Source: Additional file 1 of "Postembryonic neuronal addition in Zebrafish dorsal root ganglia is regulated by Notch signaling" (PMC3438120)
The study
The authors use transgenic zebrafish, live imaging, cell labelling and conditional block of Notch signaling to study how the DRG, the sensory ganglia lying in register with the somites along the lateral edges of the spinal cord, form and grow in embryos and larvae.

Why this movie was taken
It is part of the basic description of the first formation of the ganglia. A living, anaesthetised TgBAC(neurod:EGFP) embryo, with no treatment stated, is embedded in agarose. EGFP, shown in greyscale, is expressed in newly formed DRG neurons. It is a single panel showing several neighbouring ganglia. Each frame is a confocal projection, one every 6 min; the printed clock runs from 0 to 714 min over 120 frames. The caption gives 44 to 52 hours postfertilization (8 h), but the main text gives 40 to 52, which fits the clock better, so the exact starting age is uncertain. Scale bar 20 µm.

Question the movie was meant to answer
What do the EGFP-labelled cells of each ganglion do over time, and does their number change and, if so, how?

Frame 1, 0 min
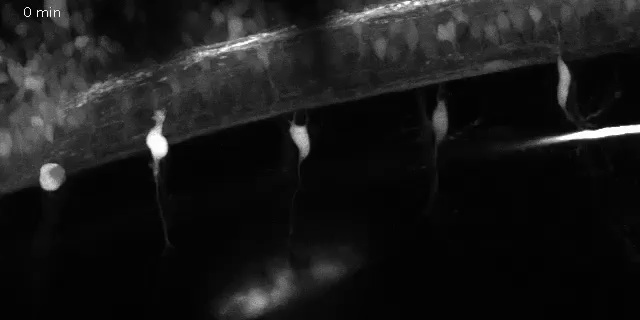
Dorsal root ganglia are segmental clusters of sensory neurons and glia beside the spinal cord. From other work, they arise from migrating neural crest cells, some of which switch on neurogenin1 and then neurod as they commit to the neuronal fate. Each neuron becomes bipolar, with a central axon entering the dorsolateral cord to carry touch and other somatosensory signals and a peripheral axon reaching toward its targets. Because neurod:EGFP marks cells on the neuronal path, the movie can test whether a ganglion gains neurons by division of labelled cells or by other cells newly switching on the reporter. Unlabelled progenitors and glia remain unseen.

Here each of five segmental positions along the cord holds what looks like a single compact EGFP-positive body, so the ganglia are at their founding stage; in other zebrafish work, ganglia near 48 h also hold a single neuron (PMC6362287). Four are already polarised: elongated somata send processes toward the cord and away from it, and one peripheral axon ends in a small, growth cone-like tip. The endmost one, toward the probable head end, is round without clear processes and has a sharply bounded dimmer sector. It may be newly differentiating, rounded for mitosis, or two abutting cells with different reporter levels, which one frame cannot settle. Labelled neurons and a longitudinal axon tract fill the cord, and the intense cable at the opposite end is probably the posterior lateral line nerve.

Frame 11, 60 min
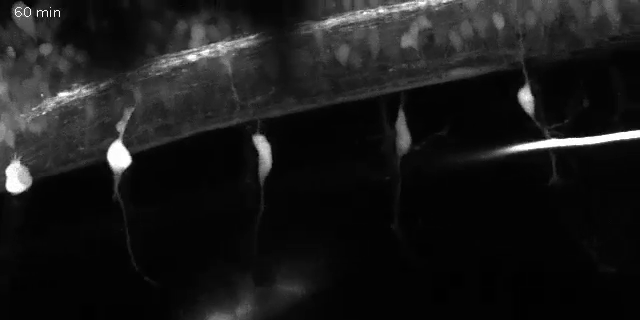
The founding neurons are extending axons rather than multiplying. None of the four polarised ganglia gains a labelled soma or shows a division. The neuron beside the endmost ganglion lengthens its peripheral axon, while its broad central process advances farther over the cord. At the lateral line end, the neuron's soma shifts away from the cord and becomes compact, leaving a thin central process. By about 30 to 40 min its peripheral axon emerges beyond the nerve, ending in a spread growth cone. This probably reflects actin-driven exploration at the tip backed by microtubule assembly along the shaft. The third neuron gives up its two-pronged fork toward the cord but keeps one fine central process to the cord edge, as in choosing one branch as the central axon, and becomes more spindle-shaped.

The endmost ganglion probably holds two abutting cells. Its bright and dim parts keep a sharp common edge for the whole hour, and from about 12 to 40 min the dim part bulges out with its own rounded, then pointed, contour. Cytoplasmic EGFP should even out within one soma, so two reporter levels side by side fit two neurons better than a pale nucleus. Both parts brighten without cleavage, and fine projections sprout toward the cord from about 40 min, favouring late polarisation over mitotic rounding.

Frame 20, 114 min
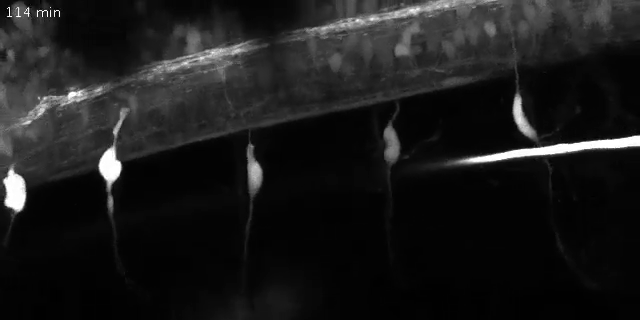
The endmost ganglion now polarises, forming the peripheral side that its neighbours already had. From about 66 to 72 min it pushes out short, blunt protrusions on the side away from the cord. By 96 min these have given way to one tapering process, which lengthens as the soma elongates. This looks like selection of one axon from several actin-rich trials, though the cytoskeleton is not labelled. The dim part has brightened until the two parts can no longer be told apart, and the whole body is now saturated, so the boundary is lost to view rather than shown to be absent. No cleavage is seen.

The third neuron draws the cord-facing end of its soma into a taper around its fine central process from about 72 min, settling into a bipolar shape. The neuron by the lateral line stretches its soma toward the nerve, reversing its earlier compaction. Its peripheral axon now runs continuously to a faint distal ending already visible at 60 min, so the spread "growth cone" may have been a branch, or a tip following an existing fibre.

A swelling forms on the second neuron's peripheral axon, possibly transported cytoplasm; a dim second cell is not excluded. No ganglion clearly gains a neuron.

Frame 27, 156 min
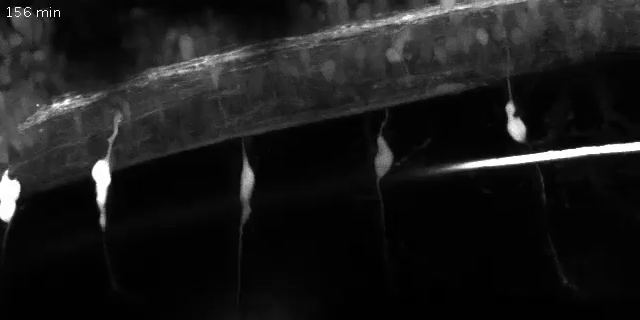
The founding neurons are redistributing their cell bodies along their axons, still with no clear gain in number. The neuron by the lateral line nerve changes most: its spindle bends by about 126 to 132 min, and by 144 min it has pinched into a large lobe nearest the nerve and a small one toward the cord. It never rounds up and its central axon stays attached, so this is probably nucleus and cytoplasm shifting toward the peripheral side, perhaps drawn by actomyosin contraction. Division into very unequal daughters is less likely; lasting separation of the lobes would revive it. Its short side process beside the nerve disappears by about 144 min, consistent with branch pruning.

The second neuron's soma extends into its peripheral axon, closing on the earlier swelling, and the third develops a similar bulge. This favours mobile cytoplasm over a second cell. The endmost ganglion gains a waist from about 126 min, keeping two abutting cells possible, though part of it is drifting out of view.

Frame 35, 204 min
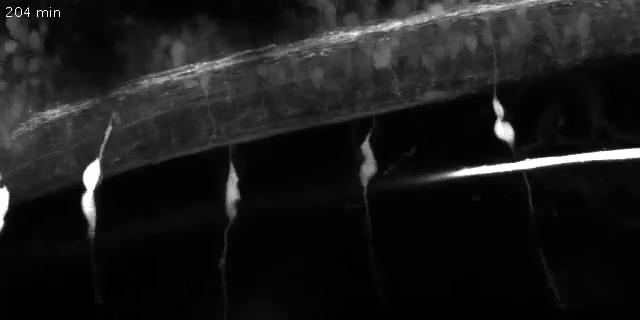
Pinching of the soma has spread to a second ganglion, so the founding cells may be becoming pairs, although no division is actually seen. The second neuron indents by about 174 to 180 min, and by 204 min a narrow waist separates two bright lobes. A dimmer strip runs along one flank of the lower lobe from about 186 min, which could be a process or a dimmer cell lying beneath it. Beside the lateral line nerve, the lobes are joined only by a thin neck by about 198 min. That persistence weakens my earlier preference for shifting cytoplasm. Division of a bipolar precursor that keeps its axons, two closely stacked neurons sliding apart, or a nucleus squeezing through one soma all remain possible. Neither cell rounds up, which argues against ordinary mitosis; a nuclear or membrane marker would decide.

In the third ganglion, the swelling below the soma is briefly cut off by a constriction at about 162 to 168 min, then the soma lengthens over it. By 186 to 192 min the whole body curves into a C whose distal part is dimmer, and it straightens again by 204 min. The fourth soma also bends into an S and begins to relax. Such remodelling can therefore be reversible without adding a cell. The lateral line neuron's peripheral axon advances modestly.

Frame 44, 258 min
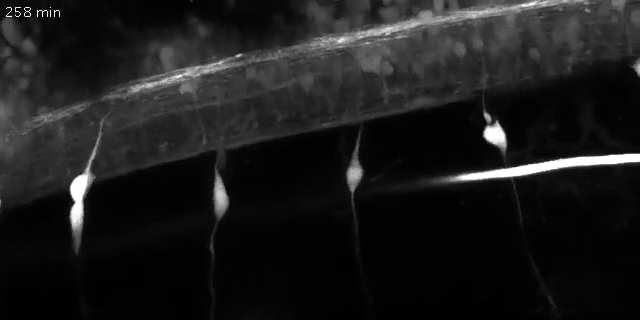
The third ganglion begins to show a possible new cell while the two pinched ganglia part ways. Beside the third founder's central process, a faint patch appears at the cord edge from about 222 to 234 min and by 246 to 258 min is a dim body about 6 µm wide. The founder neither rounds up nor cleaves, so a cell newly starting neurod:EGFP or a swelling of the central axon would fit; further brightening would favour the first.

Beside the lateral line nerve, the small lobe toward the cord shrinks from about 222 min and is largely drawn into the large one by 240 min, leaving a small, hooked remnant at the base of the central axon. One neuron gathering its nucleus and cytoplasm into a single soma would do this, but one cell sliding behind another could look the same.

In the second ganglion the waist persists and the lobes grow less alike. The one nearer the cord becomes rounder and brighter, while its partner tapers and dims toward the peripheral axon. By 252 to 258 min the central process seems to run down the rounded lobe's flank, which would fit two abutting cells. Rounding before mitosis is possible, but no cleavage is seen.

The fourth soma straightens and compacts, so its bending was reversible. A bright cell appearing beyond the lateral line ganglion has probably drifted into view as the endmost ganglion leaves, so it cannot count as a new neuron.

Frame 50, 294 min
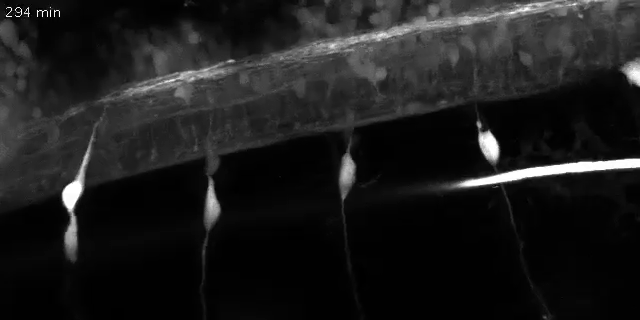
The second ganglion is resolving into what are probably two neurons with different reporter levels. From about 258 min the lower lobe fades from as bright as the upper one to little more than half its displayed brightness by 294 to 306 min. A bright bump on its upper side is withdrawn toward the rounded lobe by about 276 min, as if a bright cell were sliding off a dimmer, spindle-shaped one. The waist narrows to a fine bridge with an abrupt step in brightness across it, which one soma sharing its cytoplasm should not hold. A dimmer strip still runs along the rounded lobe's flank into the central process, and would fit the dim neuron's central axon. No mitotic rounding or cleavage is seen, so how the pair arose stays open.

In the third ganglion, the dim patch at the cord edge grows steadily and by 288 to 294 min is a small body above the soma. Its brightening favours a cell newly switching on neurod:EGFP over a swelling of the central axon. In the fourth ganglion, a fainter streak gathers over the cord in line with the central axon from about 282 min, too weak to interpret.

The lateral line neuron's soma re-elongates toward the nerve and its central remnant dwindles to a bead, consistent with consolidation of one cell. The fourth soma also lengthens without dividing.

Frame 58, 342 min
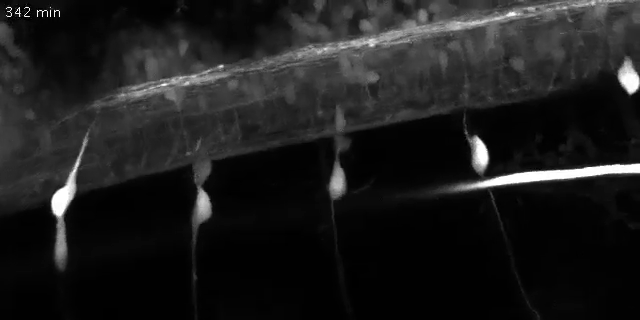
The third ganglion is now probably gaining a neuron by addition rather than division. The dim body at the cord edge enlarges and brightens into a soma-sized cell against the founder, and fine, hooked projections sprout near it around 318 to 336 min. The founder never rounds up or cleaves. A daughter should inherit its stable EGFP, so a faint, brightening body better fits an unlabelled progenitor that has recently switched on neurod. This further weakens the axon-swelling alternative.

The fourth ganglion may be following. The faint streak over the cord brightens steadily from about 294 min, and a second patch gathers just below it at the cord edge, beside the founder's central axon. Another new cell or a thickening central axon would both fit.

The second ganglion's two bodies stay joined by a thin bridge with a sharp step in brightness, and no cleavage occurs.

Beside the lateral line nerve, the bead thins into the base of the central axon by about 318 min. From about 300 min, however, the compact soma shows a dimmer side against a brighter one, and the central axon joins it along the dim side. That could be two overlapping neurons rather than one consolidated cell, or one soma of uneven thickness, so the earlier fusion of the lobes is less certain than its outline suggests.

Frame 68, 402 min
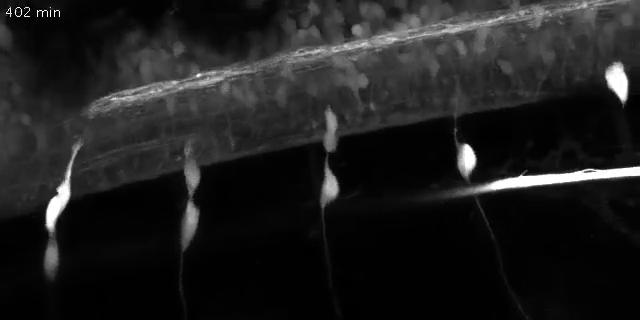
Two ganglia now appear to be growing by addition: cells near the cord edge are joining the founders as they strengthen neurod:EGFP expression. In the third ganglion, the newcomer elongates into a spindle with a short process toward the cord, and by 402 min it approaches the founder's brightness. In the fourth, the faint patches consolidate into an elongated, soma-sized body linked to the founder by a thin neck. That makes a new cell more likely than the thickened axon I kept open at 342 min. Neither founder rounds up or cleaves, so recruitment of previously unlabelled progenitors fits best, although a dim labelled cell moving into place is possible.

The second ganglion now shows most plainly that it holds two neurons. Between about 366 and 396 min the bright upper cell pushes a blunt, bright process down one side of its dimmer partner, keeping a crisp edge against it, and withdraws it by about 402 to 408 min. The dim body neither gains brightness nor deforms with it. The upper cell also loses its roundness, stretching toward the cord, which weakens mitotic rounding.

The nerve-side soma keeps its outline, but the step between its bright and dim sides sharpens, so two abutting neurons are plausible there too. No new body is clear at the cord edge above it yet. The bright cell beyond it pushes out a blunt peripheral protrusion by 372 to 390 min, then partly withdraws it.

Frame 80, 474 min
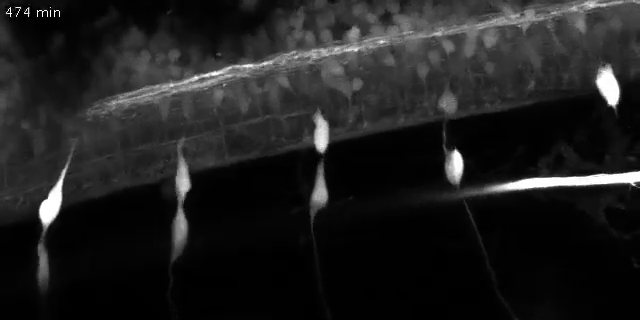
The ganglion beside the lateral line nerve now seems to be recruiting another neuron, later than its two neighbours. A faint patch over the cord, where the central axon enters, becomes detectable by about 414 min, is a rounded, soma-sized body by about 438 min and brightens modestly through 474 min. The older soma neither rounds up nor cleaves, so newly started neurod:EGFP expression fits better than division. A spinal neuron lying in the same line of sight is possible, though the body stays aligned with that axon. The older soma keeps its sharply bounded bright and dim sides, with the central axon leaving from the dim one, so two abutting neurons remain plausible.

In the fourth ganglion, the newcomer brightens until it exceeds the founder by about 462 min, and the neck between them thins, strengthening the case for two cells. The third ganglion's newcomer also overtakes its founder, which has itself dimmed.

A longitudinal fibre in the cord becomes clearer past the second and third ganglia and reaches toward the fourth, probably central sensory axons joining a tract. In the second ganglion the bridge stretches into a thin link from about 420 min, as if the bright neuron were now connected to its dim partner only by an axon. The bright cell beyond the nerve ganglion again extends a peripheral process, which shrinks to a fine tip by 474 min, as in exploratory axon initiation.

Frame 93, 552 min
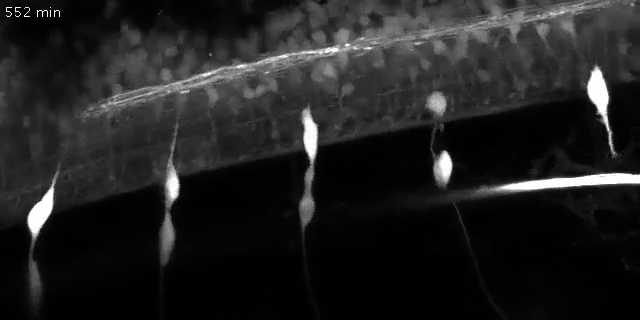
The ganglia are now mainly growing axons rather than adding cells: no new soma clearly appears and no labelled cell divides. The bright neuron beyond the lateral line ganglion finally commits to a peripheral axon. After its earlier false starts, it lengthens a process from about 486 min to roughly a soma length, tapering to a fine shaft with a slightly flared tip, probably as microtubules stabilise a successful protrusion.

In the third ganglion, the thin central process reaches farther over the cord, probably from the newcomer. In the second, the link from the bright soma now meets one flank of the dim body rather than its end, as a peripheral axon passing a neighbouring neuron would.

Beside the lateral line nerve, the recruited body brightens further, and short hooked projections appear at its base by 540 to 552 min, strengthening recruitment and early polarisation. The older soma there gives more evidence of being two neurons: its bright side sprouts a short spike toward the cord at 498 to 516 min, then withdraws it, while the established central axon stays attached to the dim side.

The fourth founder's soma shifts peripherally, leaving a longer, thicker link to its bright partner, perhaps containing that newcomer's own peripheral axon.

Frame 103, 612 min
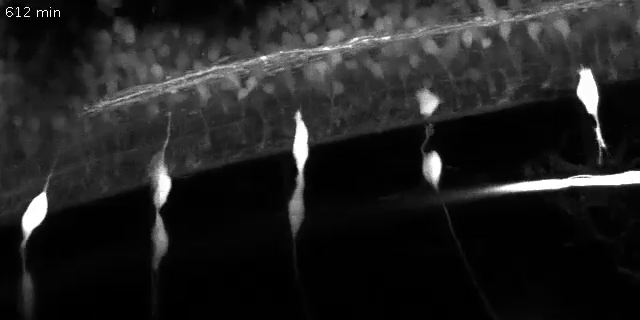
The third ganglion may now be recruiting another cell, taking it from two labelled somata to three. A faint shoulder beside the newcomer at the cord edge is barely visible around 564 to 570 min, then broadens and brightens through 612 min into a dim wedge. Neither existing neuron rounds up or cleaves, so an unlabelled progenitor starting neurod:EGFP fits better than division. A lamella from the newcomer, or a swelling of its central axon, would look similar at this size.

Beside the lateral line nerve, the recruited body alternates between rounded and angular outlines, with short points by 612 min, and has not yet elongated as the earlier newcomers did. In the fourth ganglion, the founder's soma stretches back toward its bright partner, so its peripheral shift was partly reversible.

The bright neuron beyond the nerve ganglion extends its peripheral axon only slightly, but the tip frays into fine, filopodia-like projections by 600 to 612 min as it nears the nerve, probably slowing to explore.

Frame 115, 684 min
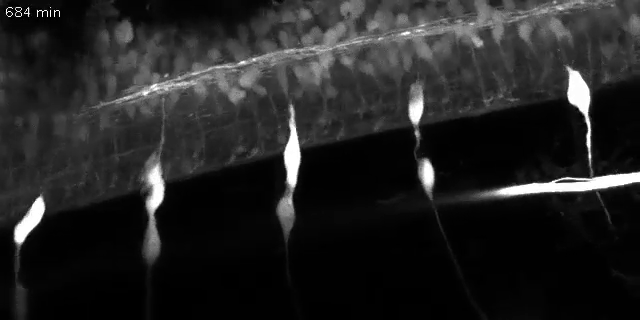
The recruited neuron beside the lateral line nerve is now polarising in line with the founder. Between about 624 and 648 min its angular body stretches into a spindle, the gap above the connecting link closes, and by 684 min a faint process points farther into the cord. This supports a DRG neuron joining the founder's axon over a spinal cell in the same line of sight.

The bright neuron beyond it sends its peripheral axon past the nerve by about 630 min and has it roughly 16 µm beyond by 648 min. The visible tip then stalls or dims back between about 654 and 672 min before reaching some 25 µm by 684 min. My "slowing to explore" at 612 min was therefore a brief pause at most, and the nerve is no stop point; contact between them is not resolved.

In the third ganglion, the dim wedge brightens and by 672 min a notch sets it off from the newcomer. Gradual brightening without rounding favours a third recruited neuron over a lamella, though late cleavage of the newcomer is not fully excluded. The fourth founder compacts again, adding no cell.

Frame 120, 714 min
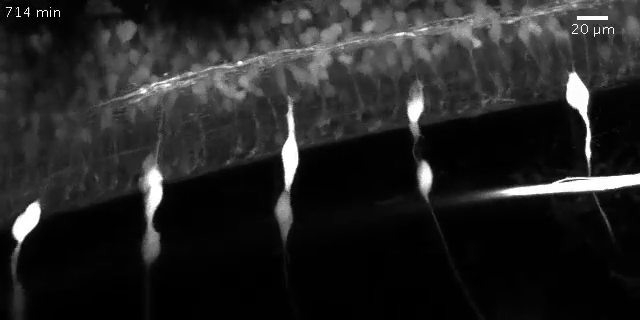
The recruit beside the lateral line nerve is now probing for a peripheral path. A small foot sprouts from its base along the link to the founder, flares into a ragged, growth cone-like lamella by 702 min, then collapses to a stub. This looks like an attempt at its second axon, perhaps using the founder's axon as a guide.

The bright neuron beyond it adds roughly 15 µm of peripheral axon past the nerve, so steady elongation has resumed. In the third ganglion, the newcomer's base bends and broadens against the founder, possibly starting its own peripheral process, while the wedge is now as bright as the newcomer and remains set off only by a shallow notch.

The movie ends with no division seen among labelled DRG cells. The third, fourth and nerve-side ganglia each probably gained at least one neuron through new neurod:EGFP expression, asynchronously. The second ganglion probably holds two neurons, one much brighter than the other, but how they became a pair was not visible. The older nerve-side soma may likewise be two. Divisions among unlabelled progenitors would be invisible here, so they could still supply these recruits.

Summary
Each ganglion began as one compact EGFP-positive body; the endmost was probably two abutting cells with different reporter levels. Most founders were already bipolar, with a central process toward the cord and a peripheral axon. Over the first 114 min they extended axons, and the endmost one polarised.

From about 126 to 318 min, founder somata pinched, bent and stretched. The third and fourth bent and straightened again without adding a cell. The second separated into a bright and a dim neuron. Beside the lateral line nerve, two lobes merged back into one outline, but a sharp bright-dim boundary then appeared inside it, so it may be one neuron or two.

New labelled bodies appeared on the cord side of founders: from about 222 to 234 min in the third ganglion, 282 to 294 min in the fourth and 414 min beside the nerve. They brightened, most elongated into spindles, and they stacked in line with the founder. This fits progenitors, unlabelled at first, switching on neurod:EGFP.

Late on, a bright neuron beyond the nerve-side ganglion made several failed protrusions. It then grew a lasting peripheral axon from about 486 min, passing the nerve by about 630 min.

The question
The labelled cells grow axons, move and reshape their somata, and their number rises in at least three ganglia, probably by addition rather than division. The fourth ganglion shows this best: one soma at 156 min, faint patches at 342 min and two bodies at 552 and 714 min. The third has a dim recruit by 258 min that overtakes the founder in brightness by about 470 min, and probably a third cell from about 560 to 612 min. The nerve-side ganglion has one compact soma at 342 min and a separate second body by 438 min. I saw no rounding and cleavage.

The answer is partial: the second ganglion's pair has an unseen origin, projections can hide overlapping cells in what looks like one soma, and progenitor divisions are invisible.

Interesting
1. Recruitment looks ordered along the body: third ganglion, then fourth, then nerve-side. Other work reports that zebrafish DRG develop from anterior to posterior (PMC6362287), so it could follow a wave of segment maturation. Confidence is low: three ganglia in one embryo, and the head-to-tail direction is my inference. Time first recruitment across many identified segments.

2. Recruits appear on the cord side, and those of the third and fourth ganglia become brighter than their founders. Progenitors may occupy a niche there, and neurod expression may fall as neurons mature. Position is moderately certain; the mechanism is a guess, since depth also affects brightness. Combine a progenitor reporter such as sox10 with neurod:EGFP, photoconvert founders, and ablate them to ask whether recruits still align.

3. Neighbouring neurons may slide over one another within an apparently single soma. In the second ganglion, a bright cell uncovered a dim one after about 258 min, then pushed a blunt process along it at 366 to 396 min and withdrew it. The nerve-side soma, split from 144 min and merged by about 240 to 318 min, later sprouted a spike from its bright side while the central axon stayed on its dim side. Confidence is moderate to high for two cells in the second ganglion and low to moderate beside the nerve. Counting outlines would therefore miss neurons. Mosaic two-colour membrane labels and a nuclear marker would settle the counts.

